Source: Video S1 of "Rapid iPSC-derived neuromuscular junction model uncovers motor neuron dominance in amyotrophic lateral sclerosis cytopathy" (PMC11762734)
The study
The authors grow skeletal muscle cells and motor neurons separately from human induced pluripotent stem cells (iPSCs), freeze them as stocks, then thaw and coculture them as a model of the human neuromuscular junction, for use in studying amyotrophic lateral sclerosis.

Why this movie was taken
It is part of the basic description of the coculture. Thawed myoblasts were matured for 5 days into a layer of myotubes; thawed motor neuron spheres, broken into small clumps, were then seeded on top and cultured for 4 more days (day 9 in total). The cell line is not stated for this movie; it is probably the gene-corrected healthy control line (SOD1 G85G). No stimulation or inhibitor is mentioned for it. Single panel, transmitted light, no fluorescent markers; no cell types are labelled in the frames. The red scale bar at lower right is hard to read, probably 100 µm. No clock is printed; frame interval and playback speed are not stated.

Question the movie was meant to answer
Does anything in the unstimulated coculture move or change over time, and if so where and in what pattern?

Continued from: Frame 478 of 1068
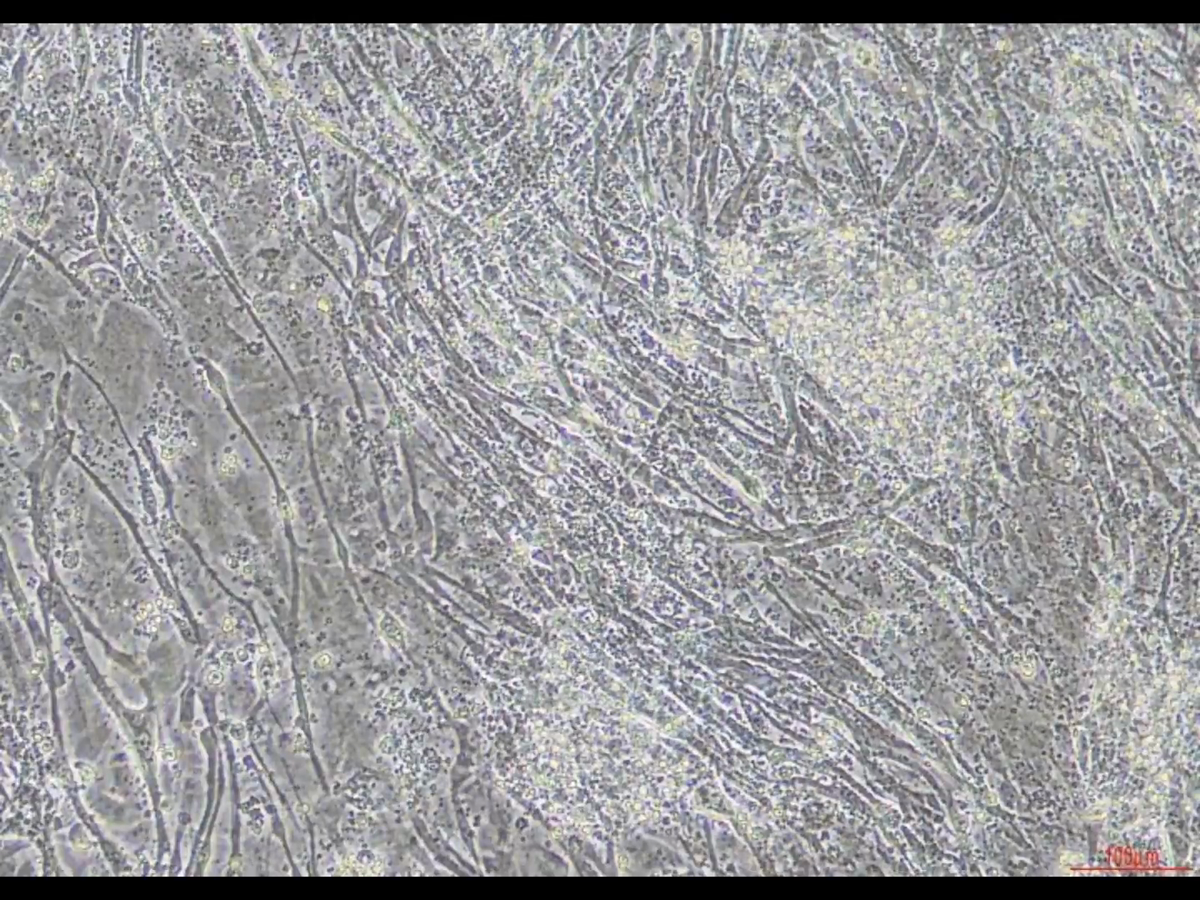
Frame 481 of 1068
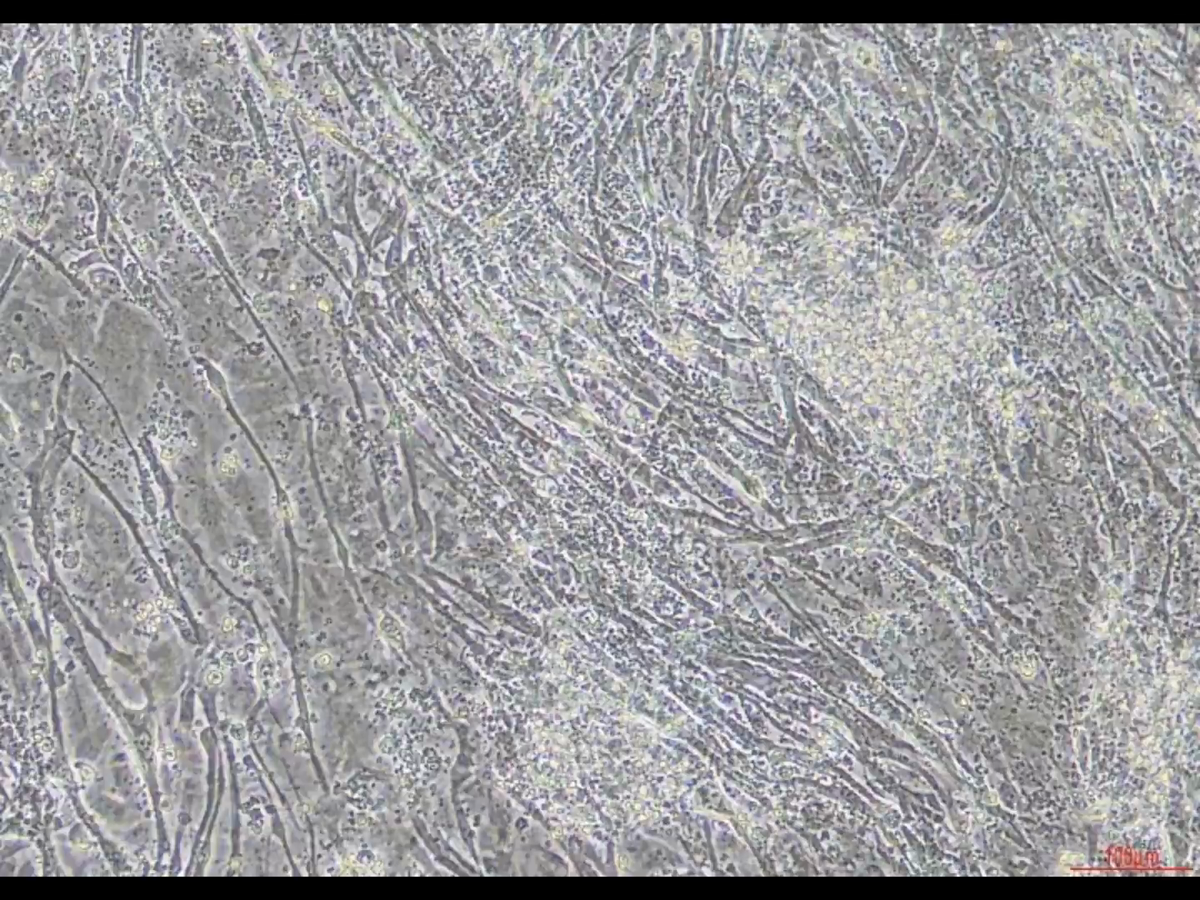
The myotubes show no contraction I can resolve over these three frames. In the part of the central band beside the large probable motor neuron clump, the pale spindle-shaped gaps keep their lengths, the crossing fibres keep their junctions, and the rounded cells lodged between fibres are not carried along. Fine detail between the fibres looks crisper, but without a shared direction along them, as a video compression refresh would produce.

The interval is too brief to add much. The earlier contractions advanced in steps about six frames apart, so these three frames may hold only one new picture of the culture and could not follow a twitch rising. The stillness fits fibres resting between the two local contractions already seen and whatever triggers them next, and says nothing new about motor neuron firing or synaptic transmission.

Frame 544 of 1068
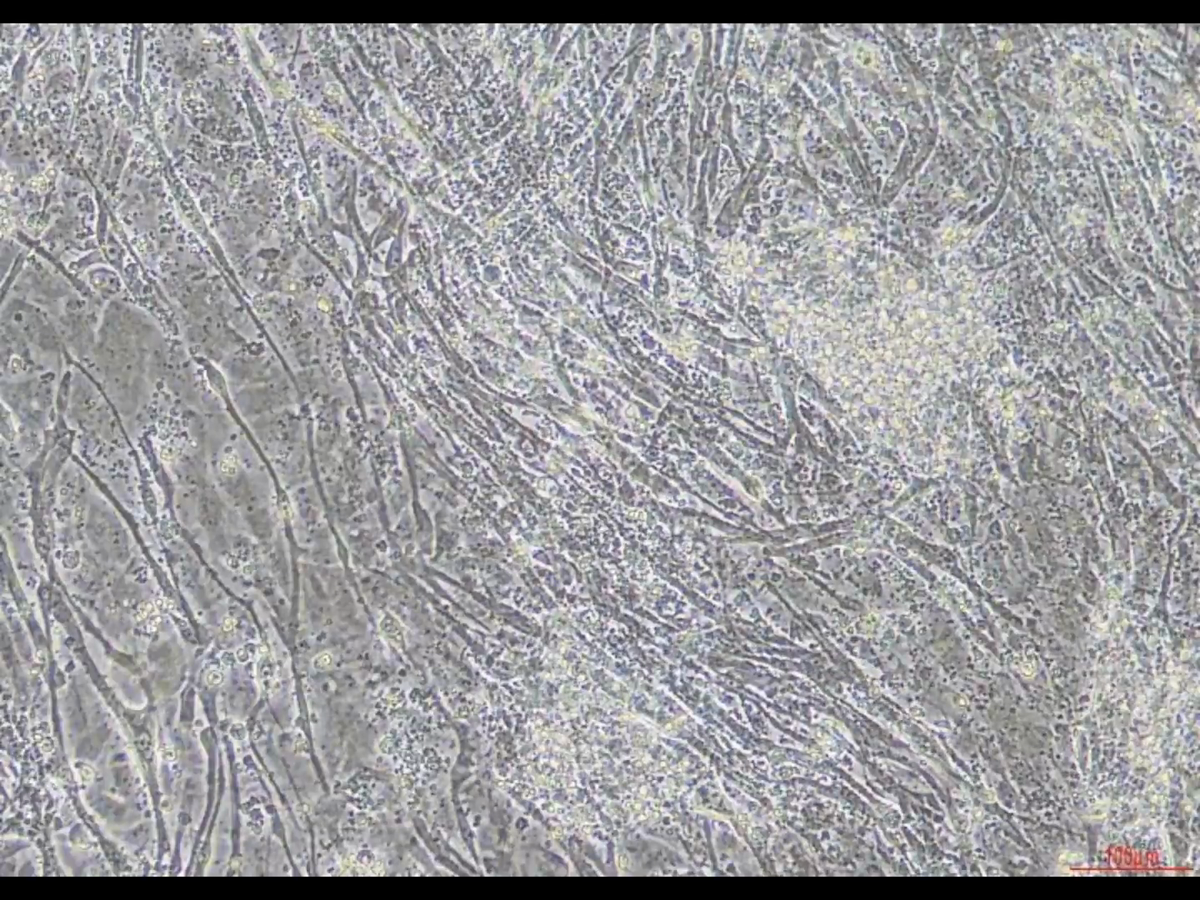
The mid-band strand of myotubes contracts again, near frame 517, repeating the first episode closely. Its two ends are drawn inward by the same roughly 3.6 µm. About 12 frames later, the outer fibres of the packed bundle beyond the lower probable motor neuron clump follow, mainly moving back toward the strand. By the end of the interval the strand has given back most of its shortening, while the outer fibres are still near their peak. The large clump and the sparser-side fibres do not move, and the narrow strand beside the lower clump that contracted in between is not the source this time.

The same fibres, amplitude and order suggest a fixed chain: one strand fires first and the outer fibres are recruited after it, probably through a shared input, a slow electrical or calcium link, or the stretch that the strand puts on its neighbours. The delay of about 0.4 s at near real-time playback again argues against one action potential simply running through. The gap since the first episode is about 11 s on that scale, so the activity is sparse. Whether a motor neuron paces it is not shown.

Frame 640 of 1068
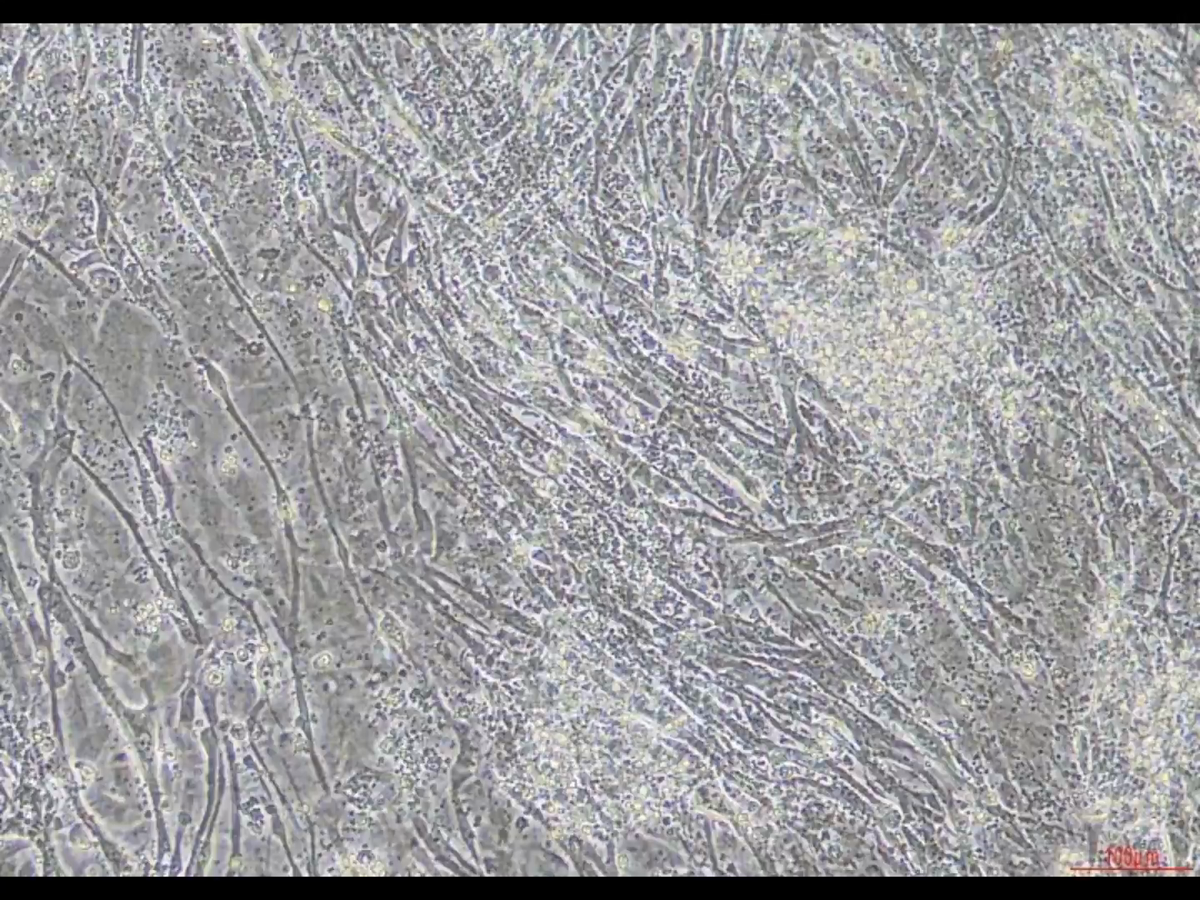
The myotubes finish relaxing and then rest. The outer fibres of the packed bundle beyond the lower probable motor neuron clump are still displaced at the start; they slide back steadily, reaching about half-way near frame 563 and close to rest by frame 580. The mid-band strand, which shortened first, is already nearly at its resting position. Afterward no fibre in the band or on the sparser side moves.

At near real-time playback, the outer fibres take about a second to lengthen. Slow relaxation fits immature muscle, in which calcium reuptake and developmental myosin are both slow; embryonic myosins have slower relaxation than adult forms (PMC10427763). The return also needs elastic attachments to stretch the fibres back, and the recovery of the earlier layout shows that these held. The strand relaxes faster than the outer fibres, so they probably differ in maturity, load or duration of activation. The rest that follows leaves the trigger untested.

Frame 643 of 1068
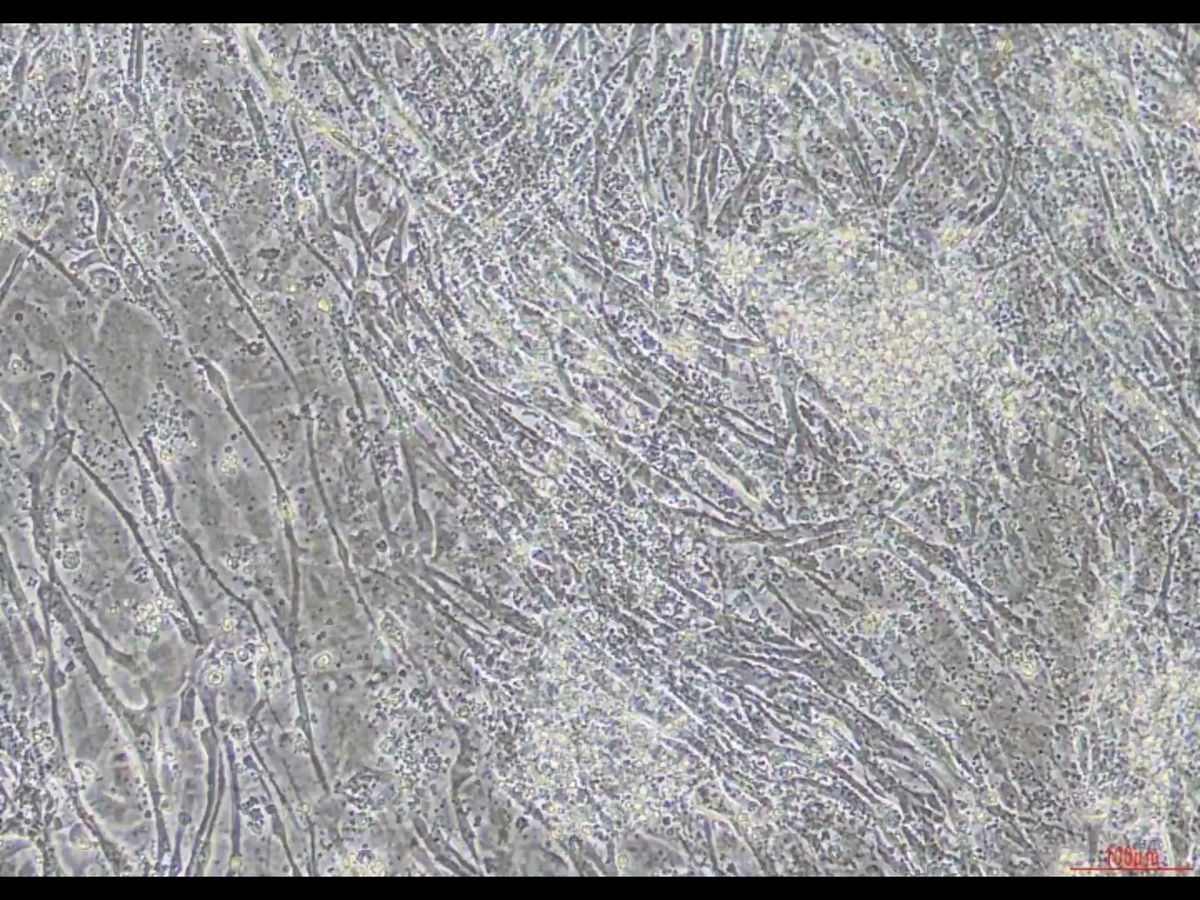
The myotubes show no contraction I can resolve over these three frames. Between the two probable motor neuron clumps, the crossing fibres keep their junction, and the long fibres running below it hold their course. The small rounded cells lodged against the tightly packed lower fibres are not carried along. Fine detail differs slightly, but without a shared direction along any fibre, so it does not indicate sarcomere shortening.

The mid-band strand and outer bundle fibres that have contracted twice are relaxed, and nothing here suggests a third contraction beginning. The window is probably only about a tenth of a second, so it adds little beyond showing that the fibres rest between episodes. It says nothing about whether the motor neurons are firing or their synapses transmit.

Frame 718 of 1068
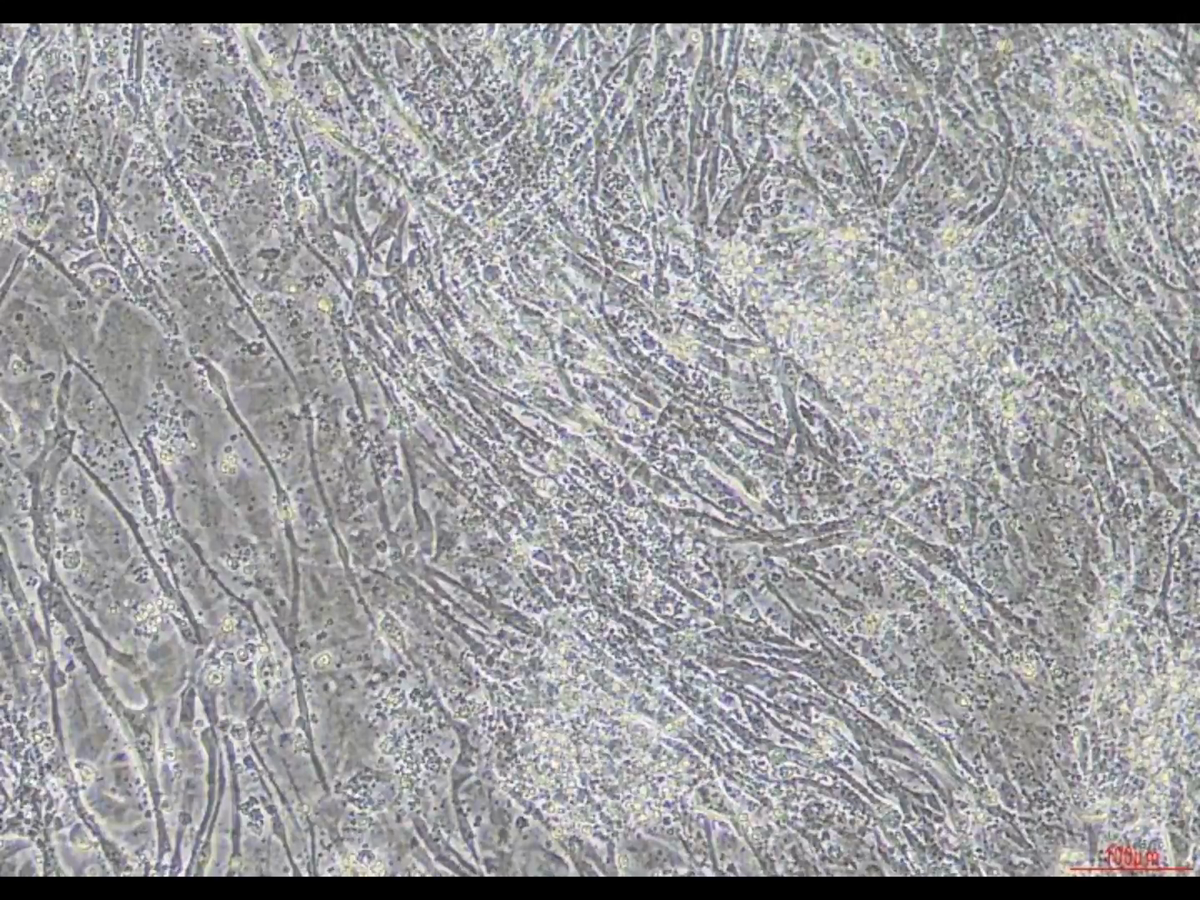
The myotubes rest for nearly all of this interval, then give a small pull at its end. Until about frame 713, the strand in mid-band, the crossing fibres and the packed bundle beyond the lower probable motor neuron clump keep their positions to within about half a micrometre. At frame 715, fibres in the middle of the band move less than a micrometre toward the band's far end, and the crossing fibres attached to them are tugged along by about 0.5 µm. The shift holds through the next few frames. The clumps and the sparser side do not move.

The pull follows the fibres and stops at its edges, so it is probably a weak contraction of one or a few myotubes in this part of the band and not a shift of the dish. Its size could mean a small fibre, a partial activation or force mostly absorbed by attachments. The long rest before it argues against rapid, rhythmic activity, but does not identify the trigger.

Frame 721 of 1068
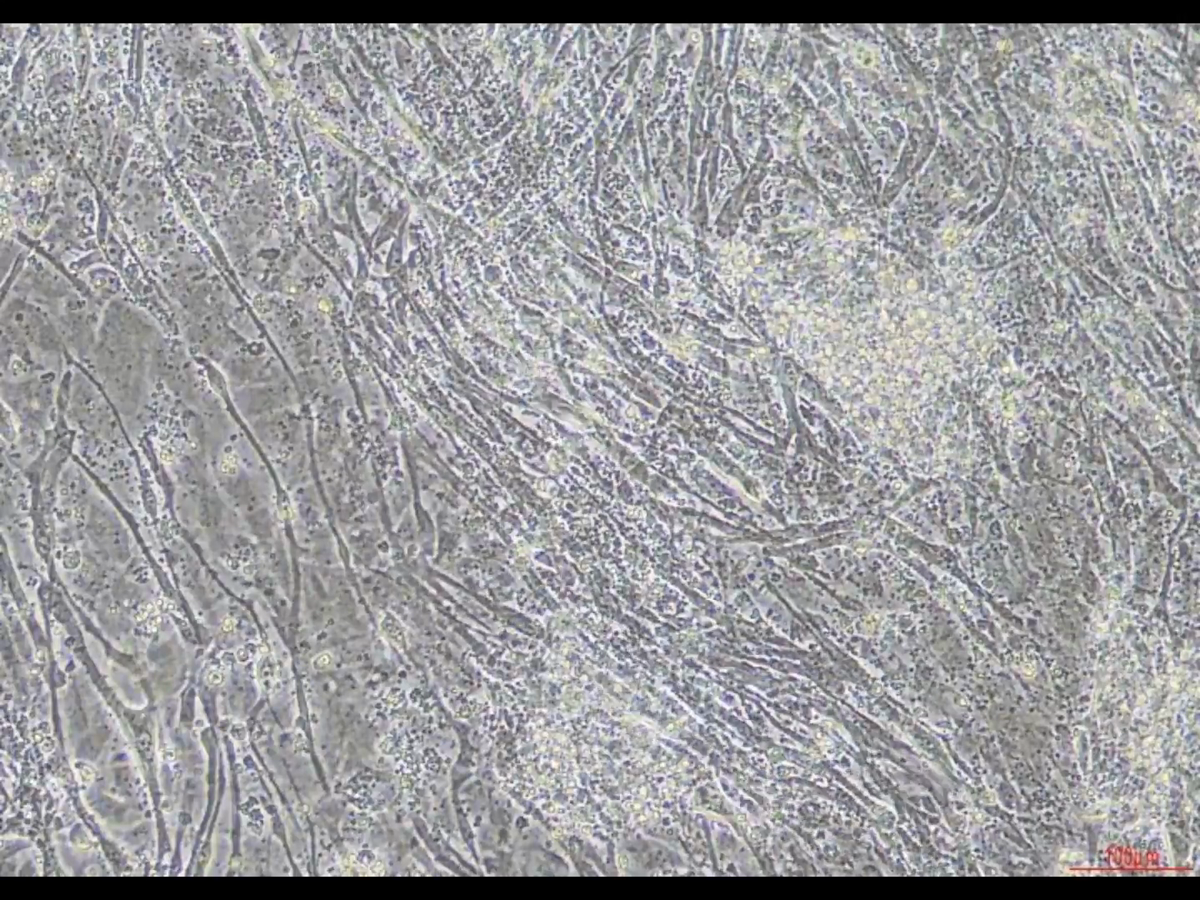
The myotubes between and around the two probable motor neuron clumps begin the widest contraction so far, in a single step at frame 721. The mid-band strand that contracted twice before shortens again. This time much of the band beside it and the packed bundle beyond the lower clump are recruited too, so about a quarter of the field moves. The fibres converge: the mid-band part is drawn toward the bundle by about 2.5 µm, and the bundle is drawn back toward mid-band by about 3 µm. The crossing fibres below the large clump shift by less than 1 µm, and that clump and the sparser-side fibres stay put, so the whole dish did not move. A compression refresh would not displace fibres in opposite directions.

New pictures come about every six frames, so the onset takes at most roughly 0.2 s at near real-time playback, fast enough for calcium-triggered sarcomere shortening. Because the weak pull in mid-band came one picture earlier, that part may have led. Shared motor input, electrical coupling between incompletely separated myotubes, or fibres dragging their neighbours could each explain the wider spread.

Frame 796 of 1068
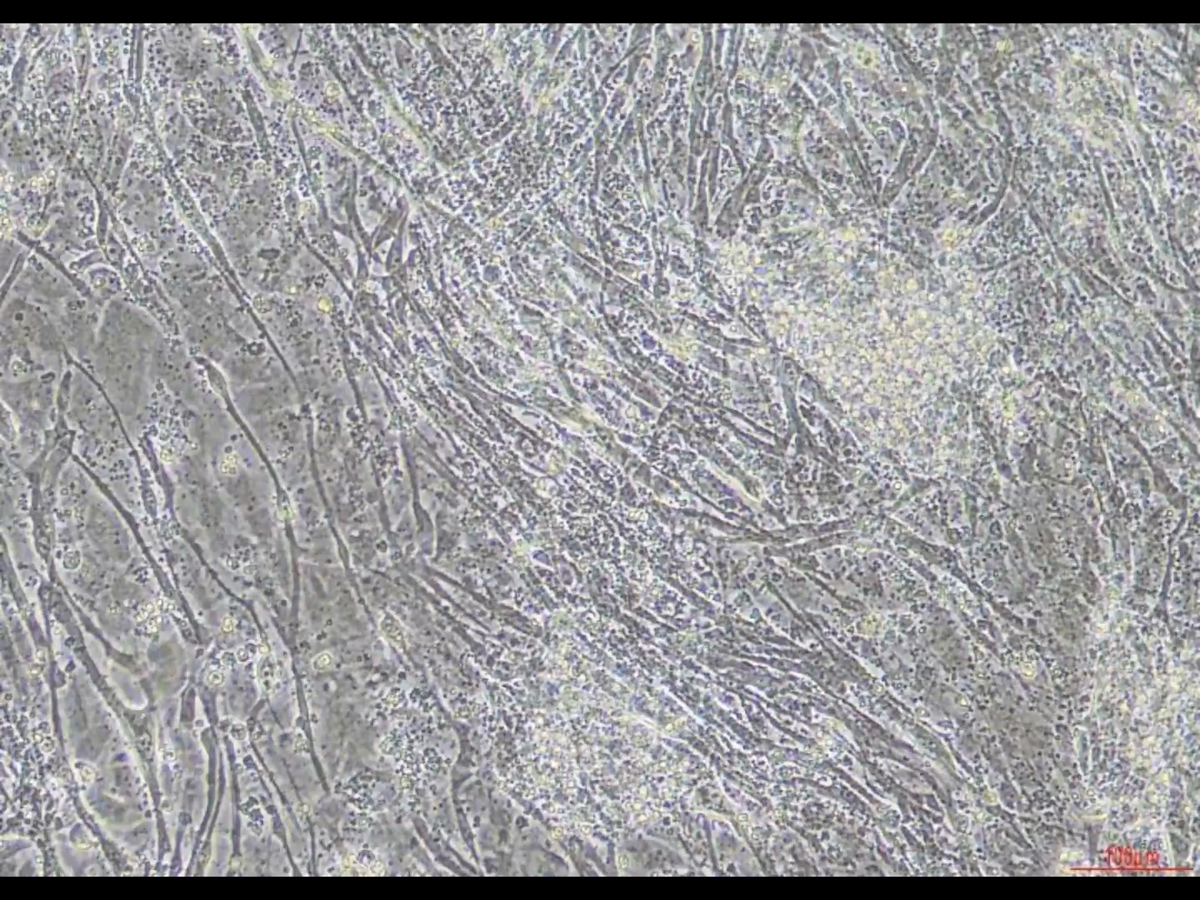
The myotubes reach full contraction and then relax. By about frame 727, the packed bundle beyond the lower probable motor neuron clump has been drawn about 5 µm toward mid-band. At frame 733 it is still about three-quarters displaced; half the shortening is gone near frame 739 and only a small residue remains by the end. The mid-band strand relaxes sooner, largely by frame 745, while the outer bundle fibres are slowest and still half-displaced near frame 753. The large clump and the sparser-side fibres stay put.

At near real-time playback the bundle takes about 0.4 s to lose half its shortening and more than a second to settle. Relaxation probably reflects calcium being pumped back into the sarcoplasmic reticulum, which lets cross-bridges detach, while stretched attachments and neighbouring fibres restore resting length. The outer fibres lagged in relaxing in both earlier episodes of this strand, so slow relaxation looks like a property of those fibres and their load. The recovery argues against contracture or tearing.

No further contraction follows in this interval. A motor neuron burst and spontaneous myotube firing would both fit the pattern.

